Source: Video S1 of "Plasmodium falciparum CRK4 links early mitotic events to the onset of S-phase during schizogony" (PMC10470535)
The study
The malaria parasite multiplies inside red blood cells by schizogony, in which rounds of DNA replication and nuclear division produce a cell with many nuclei before it splits into daughter cells. The authors ask what PfCRK4 does during these nuclear cycles, using proteomics, conditional depletion and live super-resolution (Airyscan) imaging.

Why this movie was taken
It shows the kinase-depleted condition. In the PfCRK4::HA::DD line, the kinase is stable only when the small molecule Shield-1 is present; here Shield-1 was withheld. The parasites analysed had one nucleus at the start, about 36 h after invasion. Left panel: microtubules (SPY555-tubulin, magenta) and DNA (5-SiR-Hoechst, blue), average intensity z-projection. Right panel: single transmitted-light slice with the microtubule signal overlaid. One frame every 15 min; the printed clock runs from 0 to 570 min, although the methods give 2–5 h for such imaging. Scale bar 5 µm. Brightness and contrast were adjusted for visibility.

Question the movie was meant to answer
How do the microtubule structures and the DNA signal behave over time in a parasite lacking PfCRK4?

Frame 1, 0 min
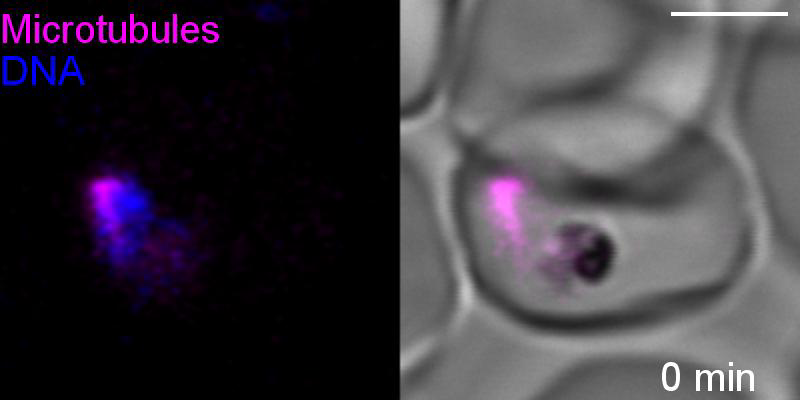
A single *P. falciparum* parasite, about 36 h after invasion, sits inside a red blood cell with its nucleus poised at the start of schizogony. It has digested much of the host's haemoglobin, and the dark body is haemozoin, the crystallised haem stored in its food vacuole. The one DNA mass lies beside the vacuole, toward the host cell's edge.

In this species the nuclear envelope stays intact through division. Microtubules grow inside the nucleus from a centriolar plaque, the parasite's centrosome equivalent embedded in the envelope. From other work, a nucleus first carries a hemispindle, a fan of microtubules from one plaque. Probably as DNA replication begins, the fan collapses, the plaque duplicates and a compact mitotic spindle forms, which later elongates to separate the chromosomes (PMC9980825, PMC10180636). Repeated, partly asynchronous rounds build the multinucleated schizont. Withholding Shield-1 destabilises PfCRK4, so the movie tests whether microtubule remodelling and DNA increase still proceed, and stay coupled, without it.

For now, the microtubules are brightest at one end of the nucleus and taper along its outer flank for 2–3 µm. This polarised array fits a hemispindle, with the plaque probably at the bright end, though the projection cannot exclude a second pole. The faint haze near the vacuole is probably nonspecific dye.

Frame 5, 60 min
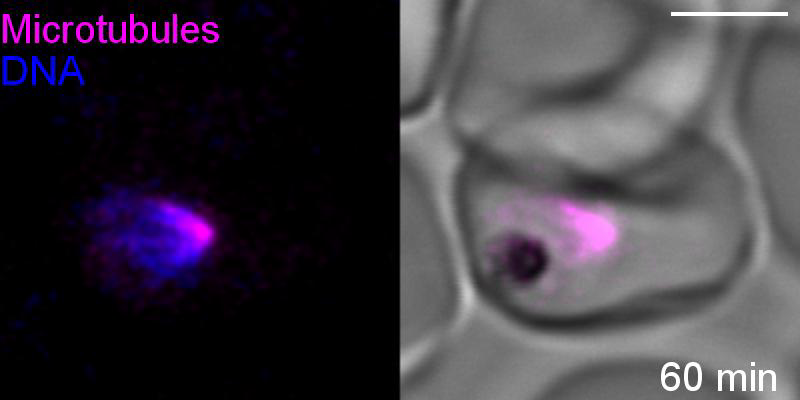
The nucleus keeps a one-ended microtubule array for the whole hour. At every time point a single bright focus sits at the nuclear edge, its shape alternating between a short fan and a more compact knot, and by 60 min microtubules splay from it along both flanks of the DNA. This strengthens the hemispindle reading: one microtubule-organising site, probably the centriolar plaque, with dynamic microtubules growing and shrinking across the nucleus. No second pole or compact bipolar spindle has appeared. It is too early to blame PfCRK4 loss, because a hemispindle is also expected before normal division.

Between 45 and 60 min the focus and the haemozoin swap sides while the red cell keeps its outline. The parasite has most likely turned inside its host, carrying nucleus and vacuole together, rather than building a new pole opposite. The DNA now looks broader and more diffuse, but the new viewing angle could explain that, so it is not evidence of replication.

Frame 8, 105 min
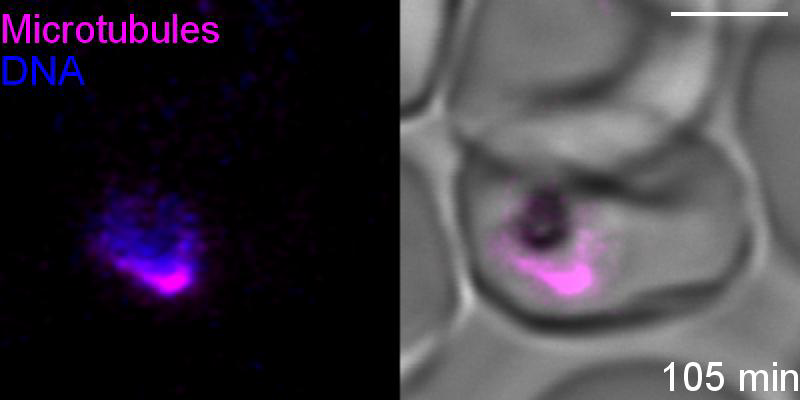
The nucleus remains in its one-pole state: 105 min in, it still has a single dominant microtubule focus and no resolved bipolar spindle. The array changes shape without gaining a pole. It is a short, compact cone at 75 min, a rounder focus with several arms of roughly 1.5–2 µm radiating over the DNA at 90 min, then by 105 min a focus with one strong arm running 2–3 µm along a nuclear flank. Repeated growth and shrinkage from one centriolar plaque would produce this, though some of the apparent lengthening is probably a change of viewing angle.

The parasite turns again after 75 min. The haemozoin blurs at 90 min and reappears across from its earlier position as the focus swings the opposite way, so the nucleus and vacuole probably rotate together in depth.

The notch in the DNA at 90 min does not lead to two separated masses, so it is not division. The later broad, dim DNA overlaps the vacuole and shows no clear increase. A delay caused by PfCRK4 loss is possible, but a normal hemispindle phase could still look like this.

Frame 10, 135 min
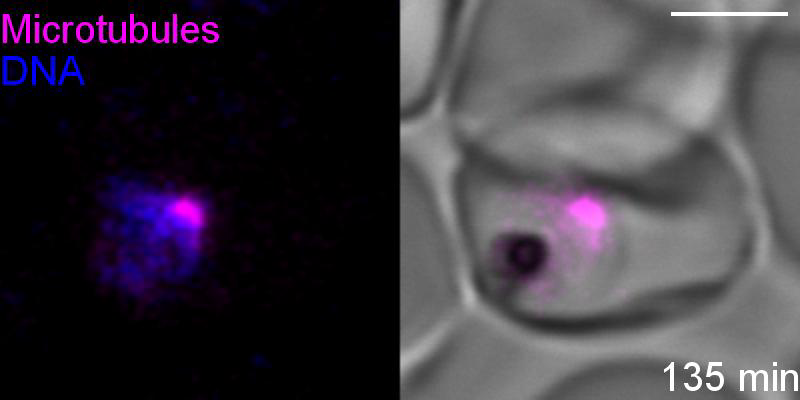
The nucleus still has one dominant microtubule pole at 135 min, and its array has become narrower and then shorter. At 120 min the strong flank arm of 105 min has given way to a rounded focus about 1 µm across with a thinner, dimmer strand that still runs 2–3 µm over the DNA; at 135 min a tail of just under 2 µm follows one flank. Microtubules probably shortened toward the plaque and partly regrew along another path, although tilt could foreshorten an arm. A very short bipolar spindle could hide in such a focus, but a long strand leaving one end still fits a hemispindle, and no second pole is resolved.

Between 120 and 135 min the focus swings about 3 µm while the haemozoin moves the opposite way, consistent with another turn of the whole parasite.

The DNA forms two limbs diverging from the focus at 120 min, but by 135 min it is again one broad mass, so the cleft was not segregation. It probably reflects nuclear shape or orientation. Turning and overlap with the vacuole still prevent judging replication, or attributing the lack of a visible spindle to PfCRK4 loss.

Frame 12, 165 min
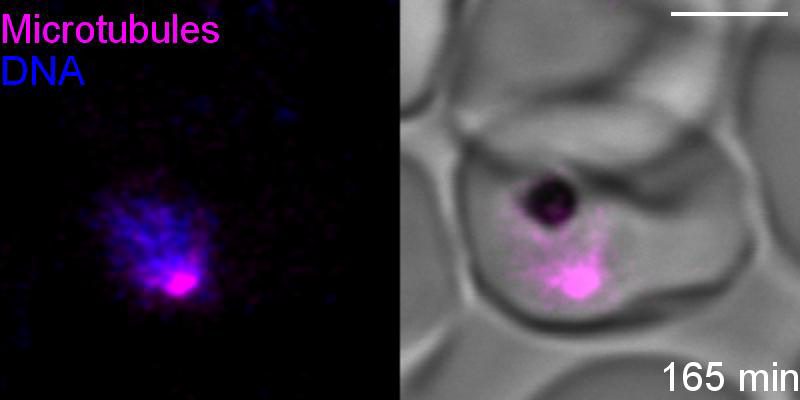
The nucleus still has a single microtubule pole at 165 min. At 150 min the focus opens into a V, with an arm down each side of the tapered DNA and the longer one faintly traceable for about 2.5–3 µm. By 165 min it is again a compact body about 1 µm across, with only short stubs and faint strands running back over the DNA. This is the same spread-and-shorten behaviour, most simply explained by microtubules growing and shrinking from one centriolar plaque.

The parasite turns by roughly 100° over these 30 min, more in the second half. The focus and haemozoin sweep round together, staying about 3–4 µm apart, which supports whole-parasite rotation. Because this turn is largely in the viewing plane, foreshortening explains less of the array's change, though some tilt remains possible.

The DNA remains one mass, densest beside the pole. It looks slightly more concentrated at 165 min, but that is too small a change to call replication. No bipolar spindle is resolved, so a prolonged hemispindle stage is becoming more plausible, though it is not established without a control.

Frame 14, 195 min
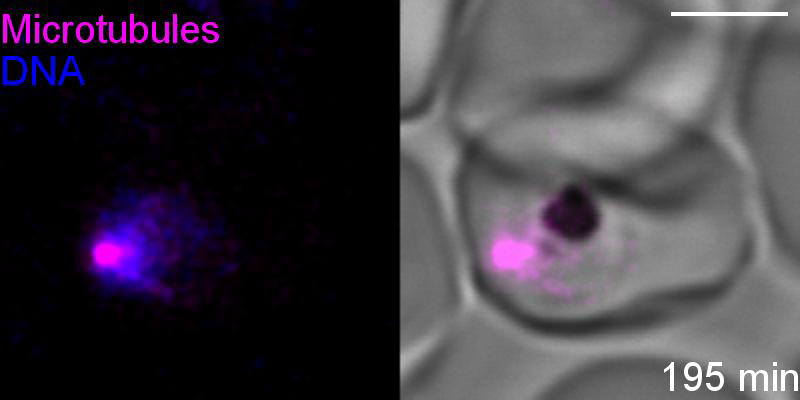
The nucleus keeps one dominant microtubule pole through 195 min, so more than three hours have passed without a resolved bipolar spindle. The focus stays about 1 µm across, slightly flattened along the nuclear edge at 180 min and rounder at 195 min, when a thin strand extends roughly 3 µm down one nuclear flank. A few microtubules have probably grown out from the plaque while most remain short.

The DNA forms a cup opening away from the pole at 180 min, and its hollow coincides with the haemozoin. The nucleus therefore probably curves around the food vacuole, or the pigment blocks some fluorescence; neither would be segregation. By 195 min the DNA is brightest as a cap against the focus and faint farther away. Chromatin may be gathering at the pole, but a changed viewing angle could also stack signal there, so replication remains unproven.

The focus swings a further 75° or so around the haemozoin, continuing the parasite's turning inside its host.

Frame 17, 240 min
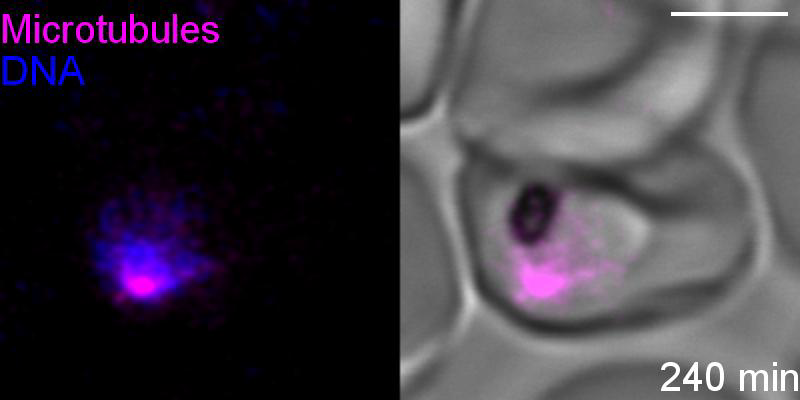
The nucleus still runs its microtubules from one dominant pole after four hours, with no resolved second pole and no separated DNA masses. The focus is largest and slightly elongated at 225 min, then smaller and flattened against the nuclear edge at 240 min, with a faint arm along one nuclear flank and a stub on the other side. Short microtubules probably regrew from the plaque, although a very short spindle within the focus cannot be excluded.

The cap of DNA seen against the pole at 195 min disperses by 210 min, when the chromatin fills a broad area with a patch away from the focus, and gathers again at the pole by 240 min. This reversal argues against steady chromatin collection or a clear genome increase.

Most of the parasite's roughly 60° turn is over by 210 min. Later changes therefore owe less to in-plane rotation, though the haemozoin's changing outline suggests continued tilt. Arrest remains unproven: in other work normal compact spindles average only about 0.56 µm (PMC8473725), too short to resolve here, and wait roughly two hours before first extending (PMC10180636).

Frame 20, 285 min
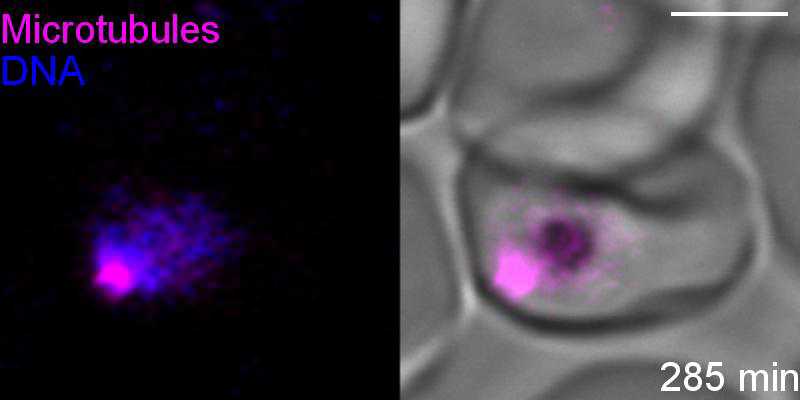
The nucleus gathers its microtubules into one compact body while its DNA stays in a single mass, so nearly five hours have passed without a resolved bipolar spindle. The flank arm seen at 240 min is gone by 255 min, and the flattened focus thickens into a blunt body just over 1 µm across that persists through 285 min. The long microtubules have probably shortened while tubulin polymer accumulates near the centriolar plaque. Tilt could also stack an array end-on, and a short spindle with unresolved poles would look similar.

The chromatin forms two limbs from the pole at 255 min, as at 120 min, but they merge again by 270 min, so this is not segregation. By 285 min dim DNA reaches about 5 µm from the focus, across the haemozoin region. That suggests a spread or reoriented nucleus rather than demonstrable replication.

The focus–haemozoin axis turns roughly 60°, and the pigment blurs, indicating another whole-parasite turn with some tilt. Prolonged one-pole organisation is increasingly suggestive of a block before spindle formation, but still needs a control.

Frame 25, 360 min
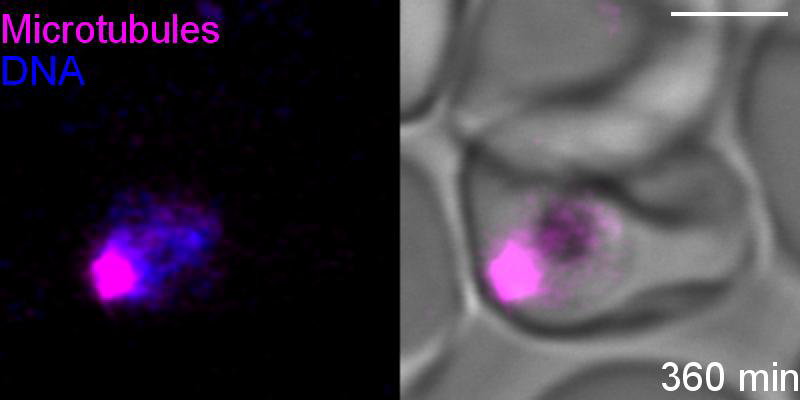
The nucleus is now building up microtubule polymer at its single pole much faster than before, extending the slow thickening that began in the preceding hour. The body is little different from 285 min at first, about 2.4 µm² in projection at 300 min with arms of roughly 1.5–2 µm along the nuclear flanks. The arms shorten as the body enlarges to about 3.8 µm² and just over 2 µm across by 360 min. The pole and haemozoin only rock by about 30° over this period, so viewing angle explains less of the growth than before, although clipped brightness may exaggerate the size. Probably nucleation or stabilisation near the centriolar plaque is outpacing disassembly, without a resolved spindle.

Side lobes at 330 and 345 min are gone by 360 min, so they are not evidence of separating poles, but a compact spindle inside the body cannot be excluded.

The DNA remains one dim, diffuse mass, densest beside the pole, with no matching increase or segregation. Microtubule assembly thus seems to continue without visible nuclear progress, which would fit a block after PfCRK4 loss; a control is still needed.

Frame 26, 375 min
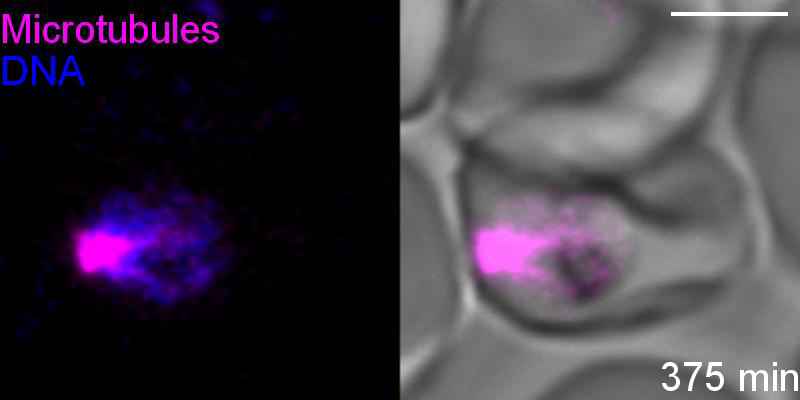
The nucleus keeps its enlarged microtubule mass at a single pole, and the mass now changes shape rather than growing further. The blunt, many-sided body at 360 min becomes a wedge about 2–2.5 µm long, broad at the nuclear edge and tapering inward over the DNA. Microtubules have probably extended from the centriolar plaque into the nucleus. However, the focus–haemozoin axis turns about 45° inside an unchanged host cell, so some of the wedge may be the same array seen more from the side. No second pole appears at its inner tip, making this look more like a dense hemispindle than an elongating spindle.

The DNA spreads from the pole as two dim limbs around a hollow that roughly matches the haemozoin. As in earlier frames, this fits a nucleus curved around the food vacuole, or pigment blocking fluorescence, better than segregation. The large polymer mass has survived the turn, which supports real accumulation since 300 min, still without visible nuclear division.

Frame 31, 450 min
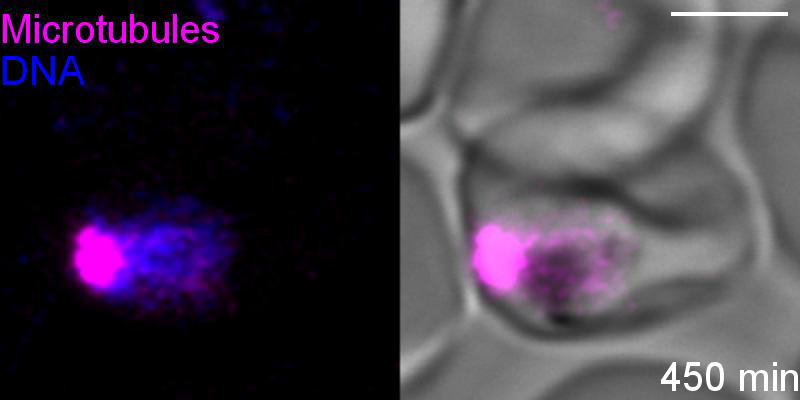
The nucleus keeps adding microtubule polymer at one pole, and the body grows by about a quarter in projected area while its outline changes. The inward taper of 375 min shortens by 390 min. At 405 min a strand extends about 4 µm from the pole across the DNA, and shorter strands leave the body again at 435 min. By 450 min the body is blunt, about 2.5 µm long along the nuclear edge and 2 µm deep. Many short microtubules probably surround the centriolar plaque while a few still grow far into the nucleus, so the mass remains a dynamic, hemispindle-like array. Duplicated plaques side by side could also broaden it, but no gap separates two poles, and clipped brightness would hide one.

The pole stays nearly fixed while the haemozoin shifts at 390 min and then settles closer to the pole from 405 min, so the parasite may be rolling around its pole axis, or pigment is moving in the vacuole.

The DNA hollow fills, leaving one mass reaching nearly 5 µm from the pole. It is modestly brighter than at 375 min, a change that added dye or a new orientation could produce as well as replication. Polymer thus accumulates without visible segregation, strengthening the case for a block before division.

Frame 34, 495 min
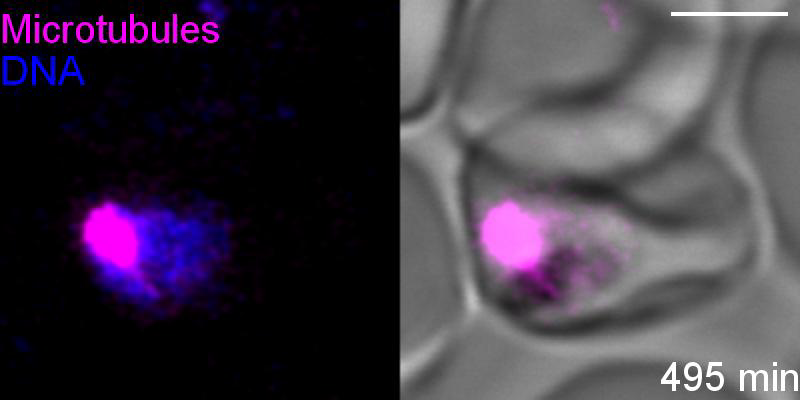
The nucleus holds its large microtubule mass at one pole past eight hours, and the polymer becomes a slightly longer, narrower plate along the nuclear edge. The body lengthens from about 2.7 to 3 µm by 480 min and tilts by 495 min, when a faint strand runs a further 1–1.5 µm from its inner end along the nuclear flank. Most polymer therefore probably stays as short microtubules near the centriolar plaque while a few grow out, so the array is still dynamic rather than a frozen aggregate. An elongated body could also hide two close plaques or a short spindle, but no gap or second pole is resolved, and the change is small enough for tilt to contribute.

The haemozoin shifts beneath the pole, consistent with modest turning. Chromatin is denser against the pole at 480 min but more even by 495 min, and the DNA reaches less far from the pole, giving no sign of segregation or a clear genome increase. Microtubule assembly and nuclear division still appear uncoupled.

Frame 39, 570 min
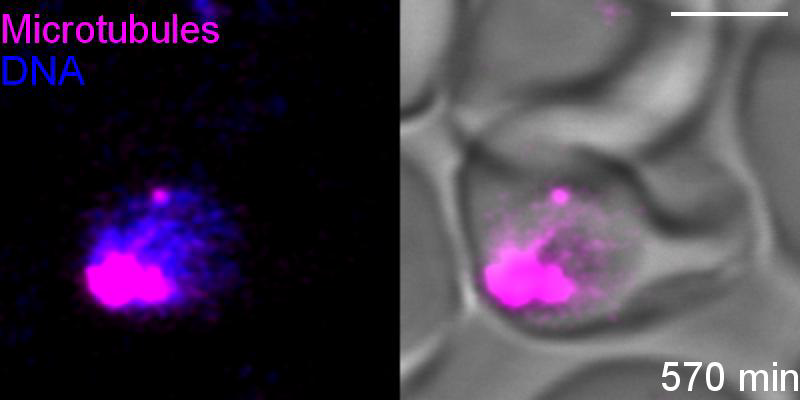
The nucleus ends the movie undivided while its microtubule mass keeps growing, but a second, much smaller tubulin focus now appears at the far edge of its DNA. It is dim at 525 min, nearly lost at 540 min, then bright at 555 and 570 min, about 3–4 µm from the centre of the main body. It could be a second plaque starting to nucleate microtubules, a detached piece of polymer or a cytoplasmic tubulin spot. At 570 min a strand from the main body points toward it but stops short, so it is not evidence of a bipolar spindle.

The main body becomes lobed and expands from roughly 3.2 × 2.2 to 3.8 × 2.7 µm, probably by continued polymer build-up. Its shift and part of its new outline at 570 min coincide with the host cell bulging outward over the parasite, so some of the last change may be reorientation.

The DNA remains one mass without segregation, yet it brightens and its projected area grows by about a third, to roughly 25 µm². Some replication is therefore possible, though spreading or further dye uptake could do the same.

After nine and a half hours, the failure to divide fits a requirement for PfCRK4 in nuclear progression, but proof needs Shield-1 controls and DNA measurements. Prolonged light exposure could contribute, and live DNA dyes can themselves inhibit mitotic progression (PMC8473725).

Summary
In *P. falciparum* schizogony, microtubules nucleated at a centriolar plaque in the intact nuclear envelope normally collapse from a one-pole hemispindle into a compact mitotic spindle, likely as replication starts, and the spindle later elongates. In this PfCRK4-depleted parasite no elongating spindle is ever seen. From 0 to 285 min the nucleus keeps one dominant focus, alternating between fans, flank arms up to about 3 µm long and knots about 1 µm across. This fits microtubules growing and shrinking at one plaque, although turning of the parasite adds apparent change. Polymer meanwhile accumulates there, slowly at first and faster after 300 min: the body's projected area is about 1 µm² at the start, 2 at 285 min, 4 at 360 min and 7.5 at 570 min, when it is a lobed mass nearly 4 µm long. Strands still grow from it, as at 405 and 495 min. The DNA spreads from about 10 to 25 µm² and brightens but stays one mass, and its temporary clefts close again. A small second tubulin focus, dim at 525 min, is bright by 555–570 min.

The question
The movie answers this partly. The microtubules stay dynamic and one-poled, then build into a large mass, with no elongated spindle and no separated DNA masses. A normal compact spindle, about 0.56 µm (PMC8473725), would not be resolved here, so the stronger evidence is the failure to extend, which normally follows in about two hours (PMC10180636). In the study's replication-reporter parasite (Video S3), the array compacts as replication begins near 90 min, elongates by 240 min and gives two nuclei by about 290 min. In the rescued parasite (Video S2), stained with the same dyes, the focus spreads and two foci appear by 225 min. This fits a block before division, and earlier work placed PfCRK4-depleted parasites just before DNA replication (PMC9980825). The DNA signal here does not itself show that: outside the tubulin mass it roughly doubles by the end. A dim DNA-dye patch in the neighbouring red cell also brightens, so dye uptake may contribute, but some replication is not excluded. Clipped brightness could hide a short spindle, and live DNA dyes can inhibit mitotic progression (PMC8473725). One cell cannot separate PfCRK4 loss from these effects.

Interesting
1. The parasite repeatedly turns inside its host: the focus and haemozoin sweep round together, notably at 45–60 and 150–195 min, while the red cell keeps its outline. The parasite may be loosely held in its vacuole. I am fairly confident of the turning, but not its cause. Tracking both in 3D, with and without Shield-1 and under actin inhibitors, would test it.

2. The second tubulin focus lies 3–4 µm from the centre of the main mass, and at 570 min a strand points toward it without reaching it. It could be a separated plaque, a polymer fragment or a cytoplasmic spot. The focus is clear, but its identity is not. Expansion microscopy with centrin and nuclear-envelope markers would tell.

3. The haemozoin is compact and dark early, paler and blurred from about 270 to 390 min, then darker again beside the pole through 555 min. The recovery suggests that the pigment left and re-entered the single transmitted-light slice rather than dispersing for good. My confidence in any true dispersal is low. Transmitted-light z-stacks with a vacuole-membrane marker would separate these.

